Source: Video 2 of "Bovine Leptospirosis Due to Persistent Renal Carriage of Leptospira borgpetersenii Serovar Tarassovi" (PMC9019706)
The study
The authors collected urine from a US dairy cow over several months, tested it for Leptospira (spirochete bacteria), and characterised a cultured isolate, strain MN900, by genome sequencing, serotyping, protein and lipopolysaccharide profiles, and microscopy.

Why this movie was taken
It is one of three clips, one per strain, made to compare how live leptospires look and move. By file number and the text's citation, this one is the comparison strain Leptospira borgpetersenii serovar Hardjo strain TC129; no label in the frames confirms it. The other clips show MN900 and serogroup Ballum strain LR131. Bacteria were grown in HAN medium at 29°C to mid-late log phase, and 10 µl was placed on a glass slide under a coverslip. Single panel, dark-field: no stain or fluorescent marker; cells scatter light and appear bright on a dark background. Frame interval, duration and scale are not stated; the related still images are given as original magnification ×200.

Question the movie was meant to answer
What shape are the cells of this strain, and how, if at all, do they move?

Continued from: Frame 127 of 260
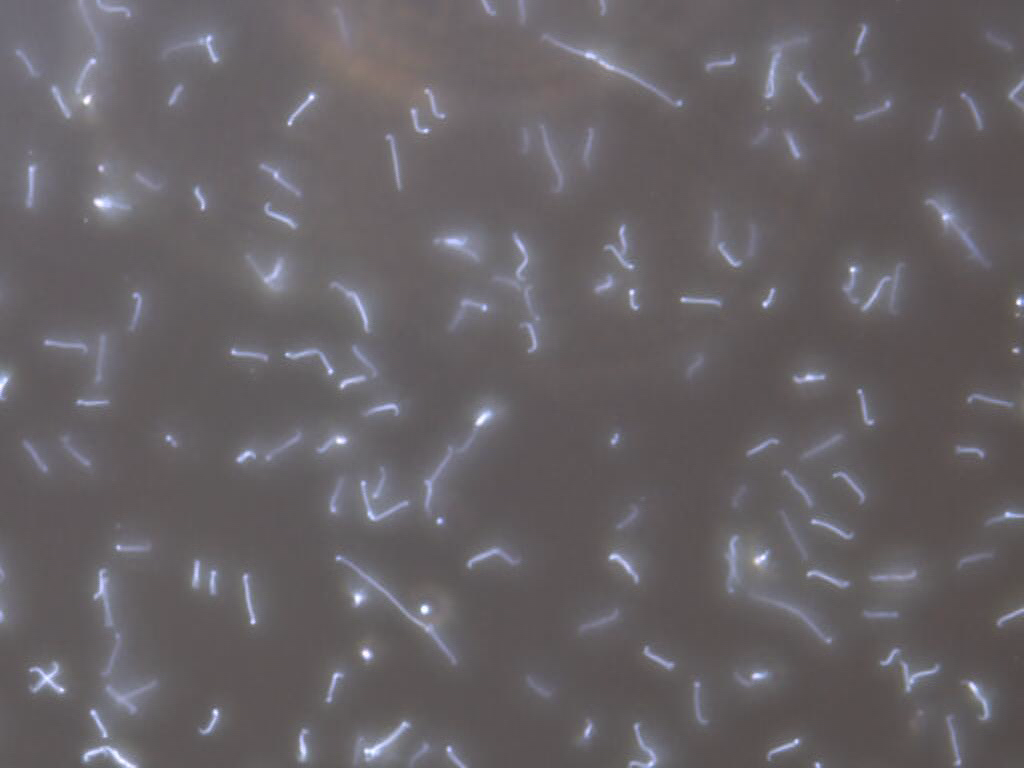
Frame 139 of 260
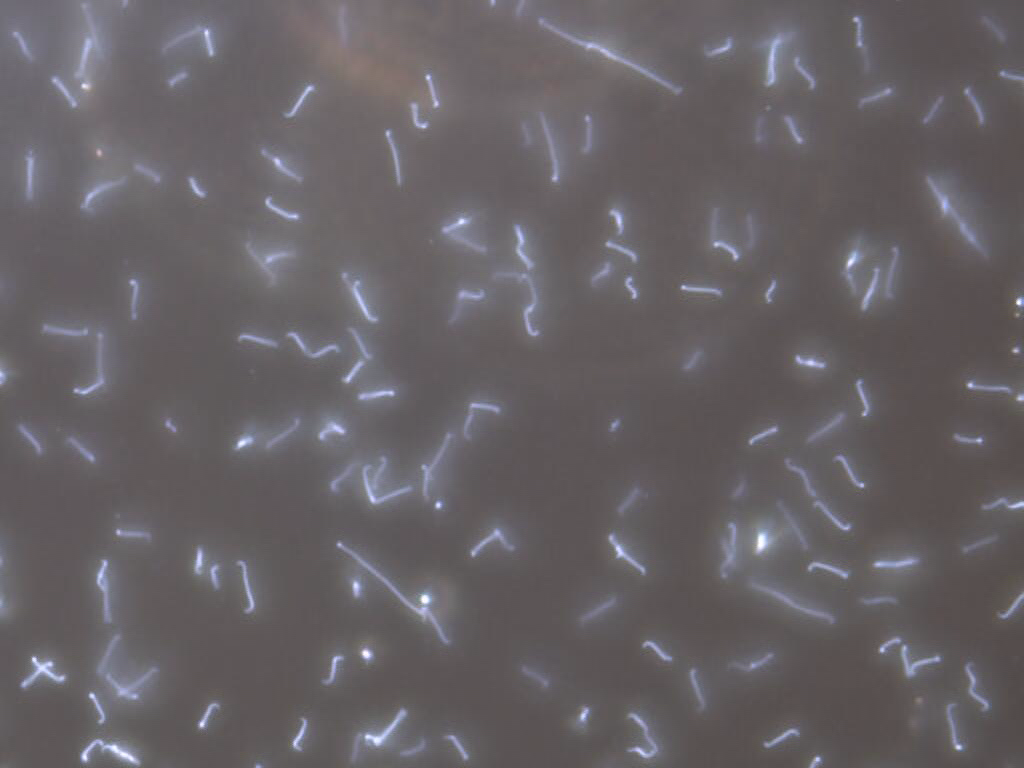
Most leptospires keep gyrating in place, and the two-armed body to the right of the clump shows one arm coming back out of depth. Its bright upper spot lengthens into a short rod within a few frames, swings outward, and settles as an inverted L that holds a roughly right-angled bend while its tip hooks and straightens. An arm rolling out of our line of sight at a fairly persistent hinge would look like this, probably with flagella driving the tip. As it swings, its lower end parts from the neighbouring chain, so that alignment was contact or overlap.

Below the clump, the shallow inverted V sharpens yet stays continuous, modestly favouring a joined pair or one bent cell over two separate cells. The bright-ended body just above the clump reopens into an arch, supporting foreshortening as the source of its spot. Above and to its left, the hinged body flattens and then folds into a zigzag, showing flexion at several points, perhaps including a junction between cells. The swimmer has now closed to within a small gap of that body's near end, having covered about one and a half cell lengths along its axis since frame 25, while its neighbours went only with the drift.

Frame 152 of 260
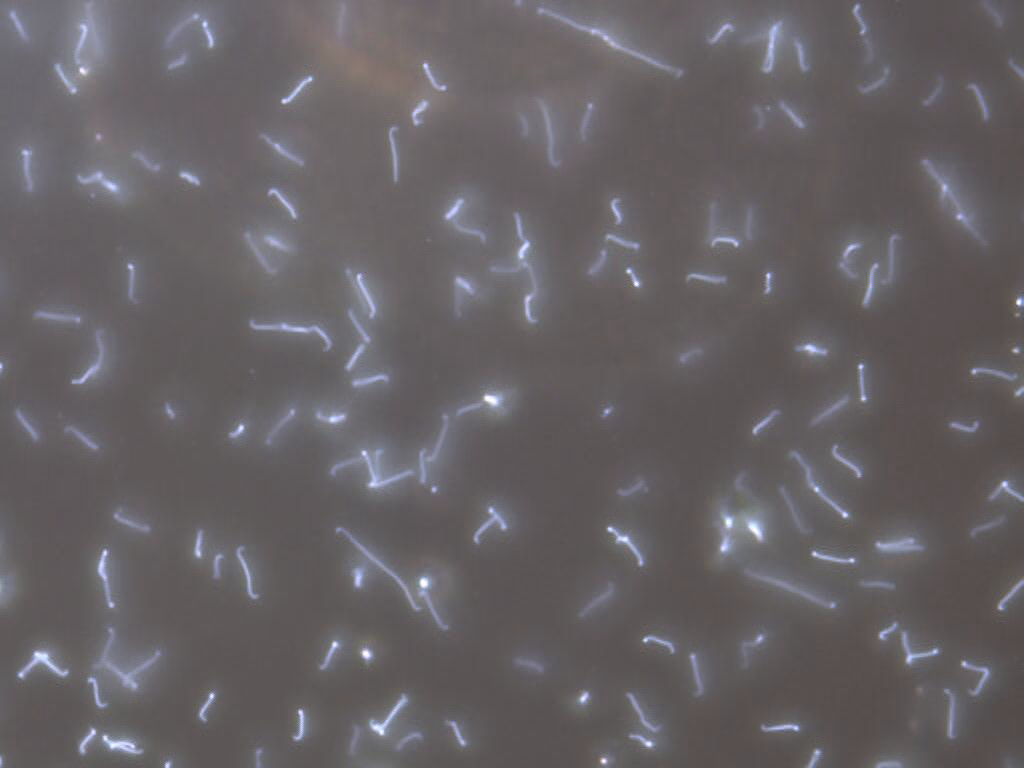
Most leptospires keep gyrating without travelling, but the swimmer reaches the hinged body above the clump and comes to lie against its near end. This is a chain built by contact while we watch, so an end-to-end outline need not mean unfinished division.

The ends also help separate long cells from chains. The filament beside the bright round particle below the clump forms a tiny ring partway along, then shows a bright dot and finally a hook there, while the remaining segment lies offset. A hooked pole at that point suggests two cells abutting or overlapping rather than one long filament.

Just below it, a short cell alternates every few frames between an S and a nearly straight rod with a bright tip. Both hooks vanish together, as expected if the whole cell rolls or its ends turn nearly in phase.

The two-armed body right of the clump opens from its inverted L, lines up with the neighbouring chain again, then foreshortens its upper arm into a bright spot. Its return to the same place weakens my earlier conclusion that this was only chance contact: a flexible attachment, its link sometimes out of view, is possible.

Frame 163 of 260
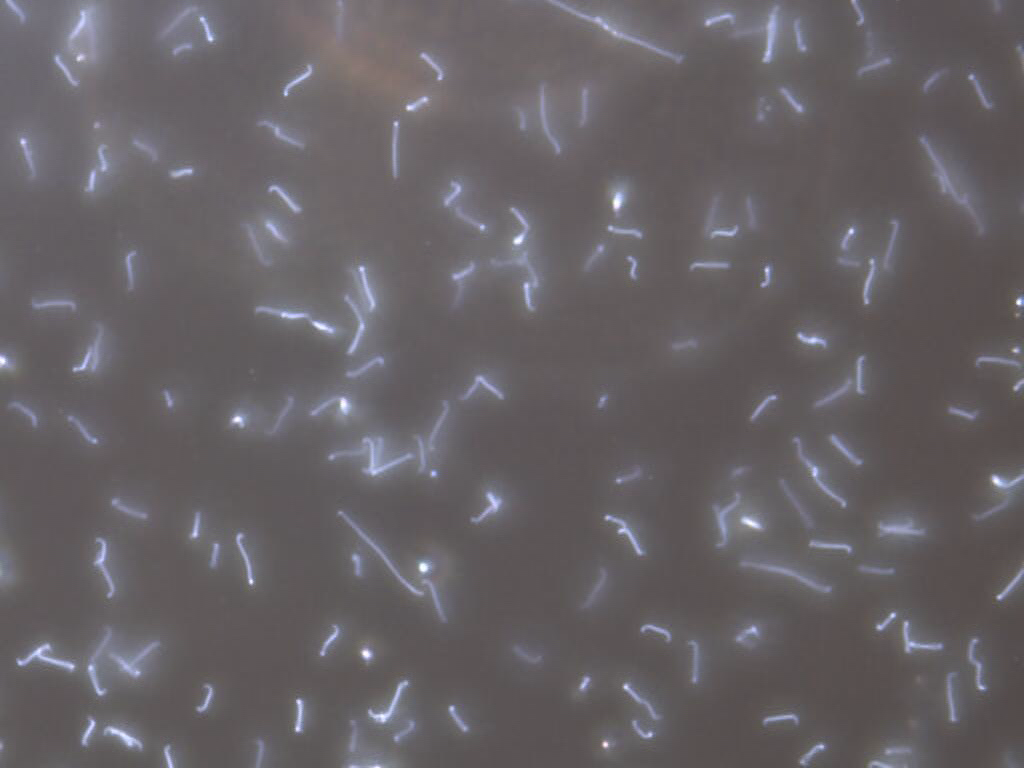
The leptospires are still gyrating without travelling, and arms tipped out of view come back quickly. The two-armed body right of the clump keeps its upper arm as a bright spot at first. The spot then elongates, and within about two frames the arm swings out and down, making an inverted V. Repeated folding at the same bend favours a lasting hinge, perhaps between sister cells. Its lower end stays beside the neighbouring chain with only a small gap, so attachment remains unresolved.

Left of the central vertical chain, a long body behaves similarly: one segment stays extended while the other hooks, straightens, then becomes short and bright. Separately driven segments could do this, presumably through their own periplasmic flagella, although Brownian tipping could contribute.

Near the lower-right corner, the wavy body curls into a C and reopens as a long S, again reversing its bend. In the bright cluster on the right, one compact cell opens into a branched outline, probably overlapping bodies rather than true branching.

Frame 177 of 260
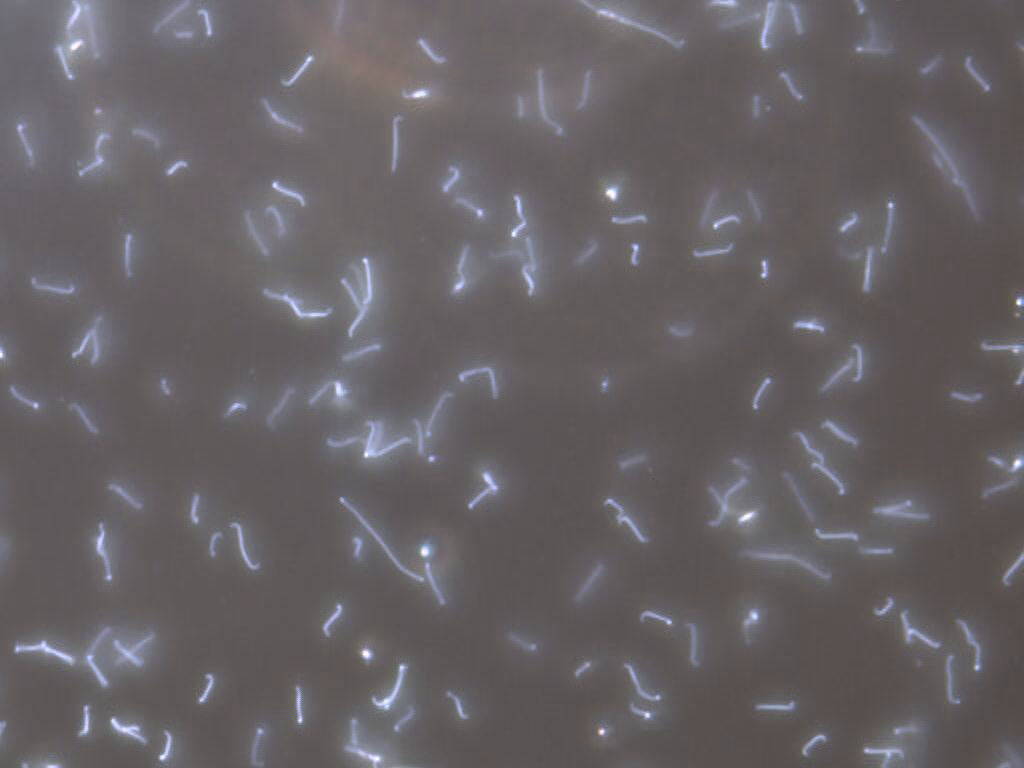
The leptospires keep gyrating without travelling, and the two-armed body right of the clump now flexes in both directions at the same bend. Its arms close from an inverted V into a narrow hairpin, then swing apart to roughly a right angle while the tip of the upper-left arm hooks. The bend persists throughout, which supports a lasting hinge, though rolling would also change the apparent angle. A small gap keeps separating it from the neighbouring chain, so attachment there is not supported now.

Left of the central vertical chain, the long body's short, bright segment lengthens within a few frames, then lifts until the two segments make a shallow V, as an arm returning from depth would. Just above the clump, a cell's bright end becomes a clear hook and later a bright spot again. That full cycle is strong evidence for a bent pole or arm revolving through depth, probably under flagellar torque, with Brownian rolling possible.

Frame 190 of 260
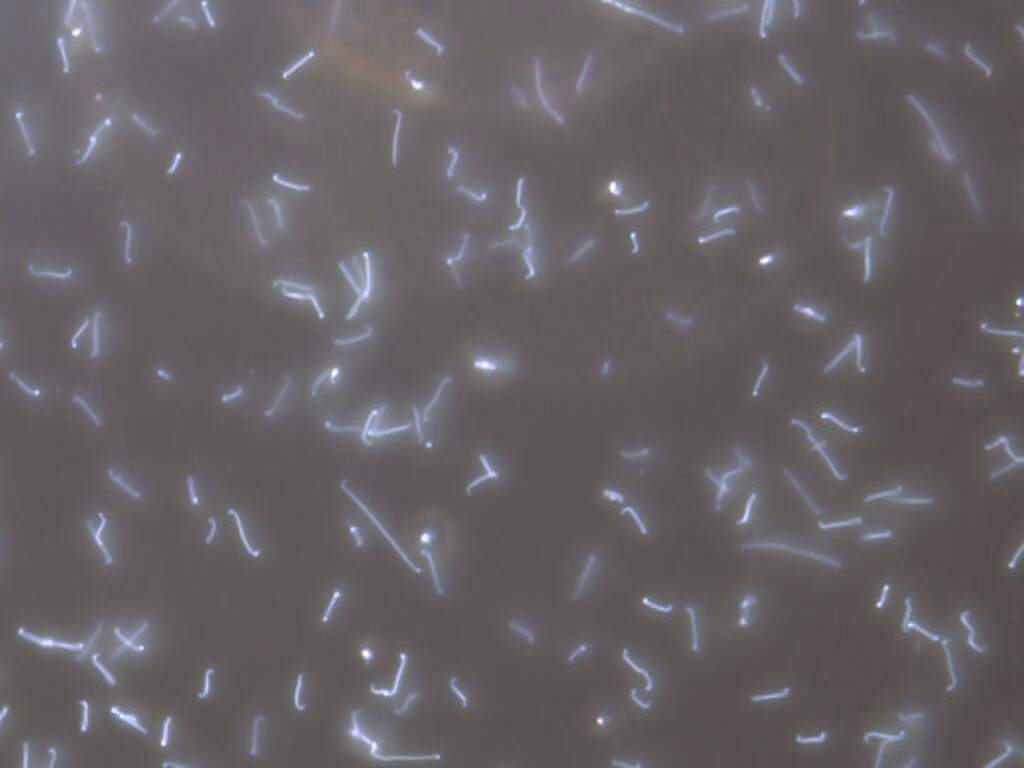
Most leptospires keep gyrating without travelling, and the two-armed body right of the clump now loses both arms from view. It opens from a right angle into a shallow zigzag, then contracts over several frames into one bright, compact spot, with a clear gap to the neighbouring chain. Earlier only one arm vanished, so now the whole body has probably tipped toward our line of sight, folded at its hinge, or both. Flagellar torque or Brownian tumbling could do this.

Left of the fan-shaped group above the clump, the swimmer and the hinged body stop looking like one bent chain. The swimmer, slightly out of focus and so probably at another depth, slides alongside the hinged body until the two lie nearly parallel; together they resemble a folded hairpin. Their contact was therefore not a fixed join, and continued axial motion of the swimmer best explains the change, though the hinged body also bends here.

At upper right, a seemingly continuous long filament now shows a gap near its lower end. It may be two aligned cells rather than one undivided cell, unless a linking segment has tipped out of focus.

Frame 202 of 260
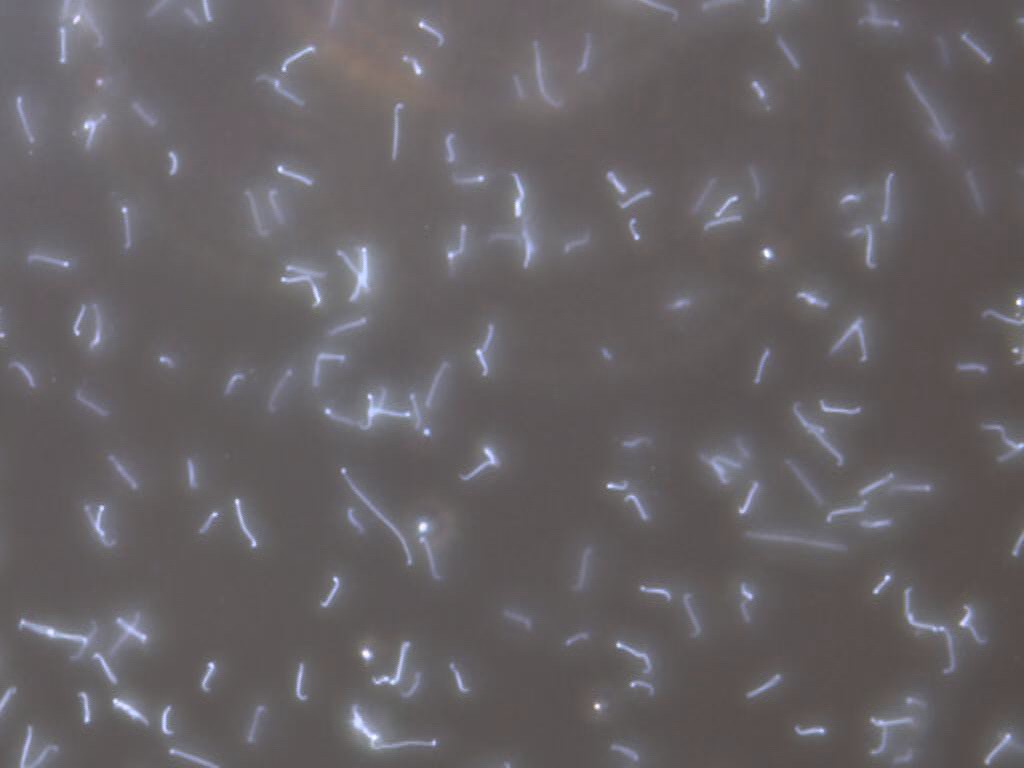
Most leptospires keep gyrating without travelling, and the two-armed body right of the clump recovers from its compact state. Its bright spot first resolves into two short, nearly parallel pieces, then an arc with a bright end, and within about two frames it springs into a shallow zigzag, bent at its middle. Two arms folded and tipped toward our line of sight would reappear this way, again supporting a flexible hinge. Just above the clump, a long-persistent bright end lengthens into an arm and swings out to a right angle, while the upper cell of the vertical chain does the opposite, its lower hook shortening into a bright block. Flagellar torque could drive these turns, with Brownian tipping contributing.

Beside the fan-shaped group, the swimmer has drawn level with the hinged body, so two left-hand ends now lie side by side while the hinged body bends separately; they behave as two unattached cells. At upper right, the filament's gap has widened, favouring two separate cells there.

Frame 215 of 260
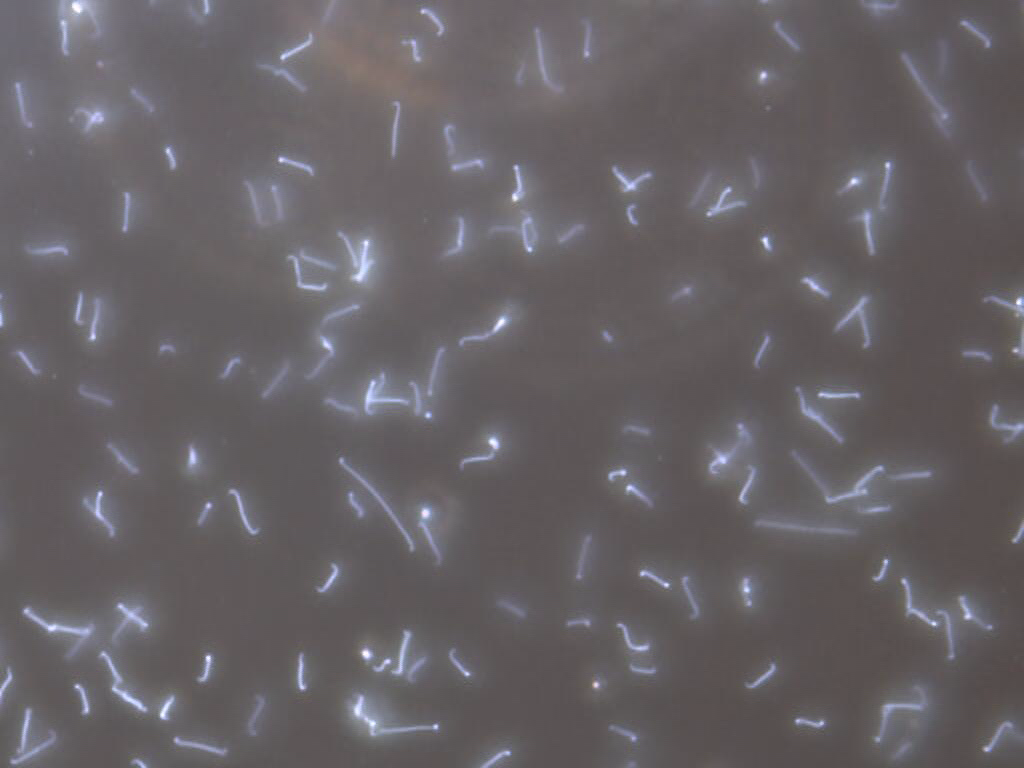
The leptospires keep gyrating without travelling, and the two-armed body right of the clump completes another fold-and-extend cycle. Its shallow zigzag shortens into bright spots, then one arm lengthens away from the spot until the body lies extended, with its far end still bright. That end has probably not fully returned from depth. Just above the clump, the right-angled body opens through an arch into a wavy form, then its upper arm shortens and brightens again. Flagellar torque on flexible bodies fits both, with Brownian tipping possible.

Left of the long filament below the clump, a slender cell briefly shows a bright dot at one end and a hook at the other, then hooks at both. Its bent poles therefore seem to lie in different planes or turn out of phase.

In the vertical chain, the upper cell ends in a bright spot, separated by a gap from the lower part, which now forms a narrow loop. At least two cells probably met or overlapped there.

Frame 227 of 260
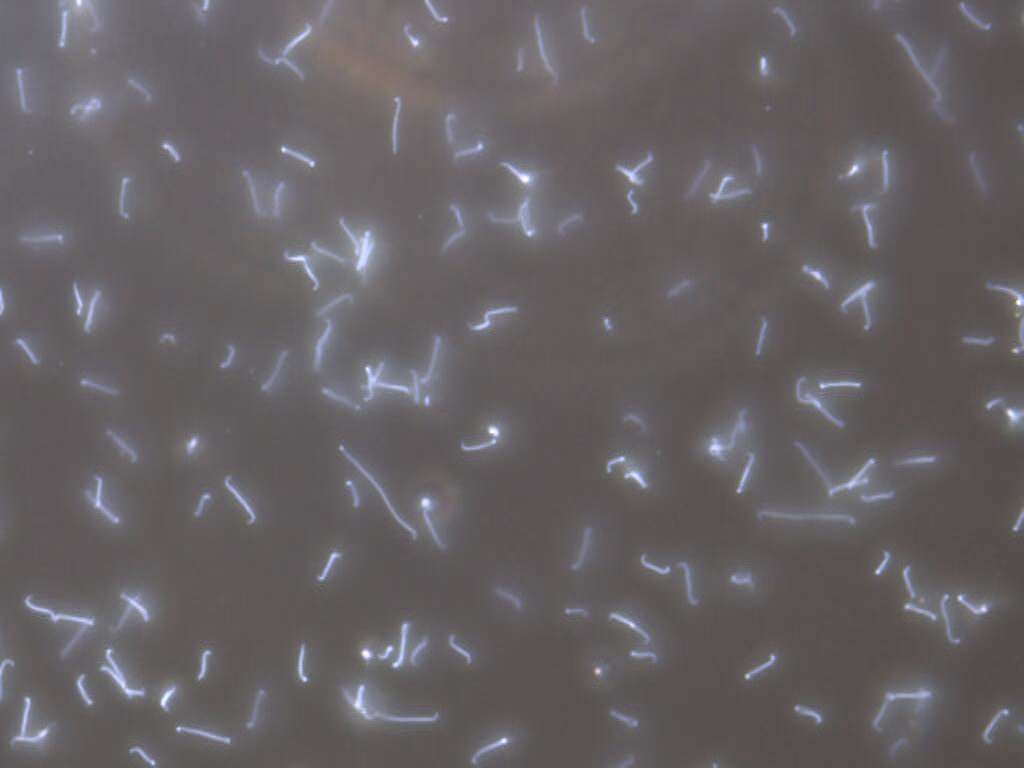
Most leptospires keep gyrating without travelling, and one short cell, left of the lower end of the long filament below the clump, shows both poles turning through depth. Within a dozen frames it takes C-like outlines, becomes a nearly straight rod with bright ends, then a J, and then an S. Rolling a flat, rigid S would not produce that C, so the hooks either lie in different planes or change their relative angle, presumably through separately driven periplasmic flagella. Without net thrust, this turning would leave the cell in place.

The two-armed body right of the clump brings its bright end back into profile as a stepped zigzag, keeping its midpoint bend. Beside the fan-shaped group, the swimmer has pulled clear of the hinged body and a gap separates them, so their long contact was temporary. At lower right, an L-shaped chain also parts at its corner, so contact or overlap is likely there, though a link turned out of view remains possible.

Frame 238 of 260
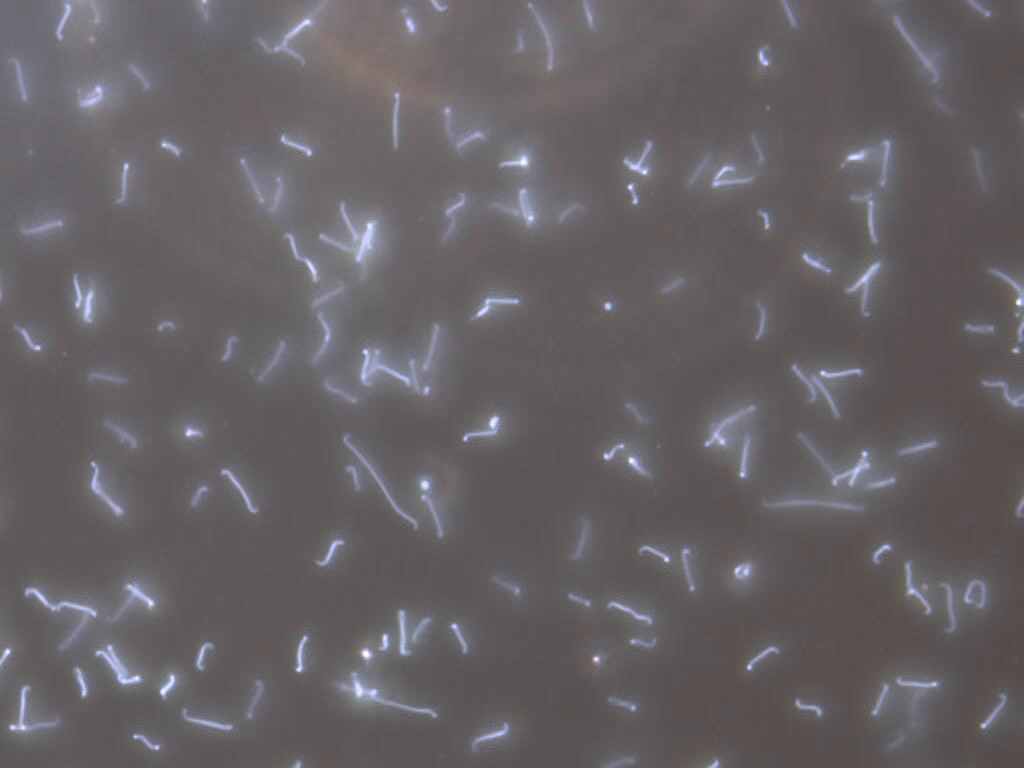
Most leptospires keep gyrating without travelling, and the short S-shaped cell below the long filament shows its poles out of step. It becomes nearly straight with a bright tip at each end, then has a bright upper tip with the lower end hooked, swaps to the reverse, and returns to an S. Each hook thus seems to turn through depth at a different time. A rigid body with its hooks set in different planes could give the same alternation while rolling, so independent pole rotation is not proved. Flagellar drive remains likely.

Above the clump, the swimmer now points into the fan-shaped group and its leading end meets the nearest cells there.

Near the lower-right corner, a hooked cell with a bright end bends into an arch and then a nearly closed ring, most of it within the last few frames, again suggesting a very flexible body or joined pair. The L-shaped chain below it now has a wider gap, favouring separate cells. In the right-hand cluster, a compact body extends into a long arm while one end stays bright, probably as it tips back into profile.

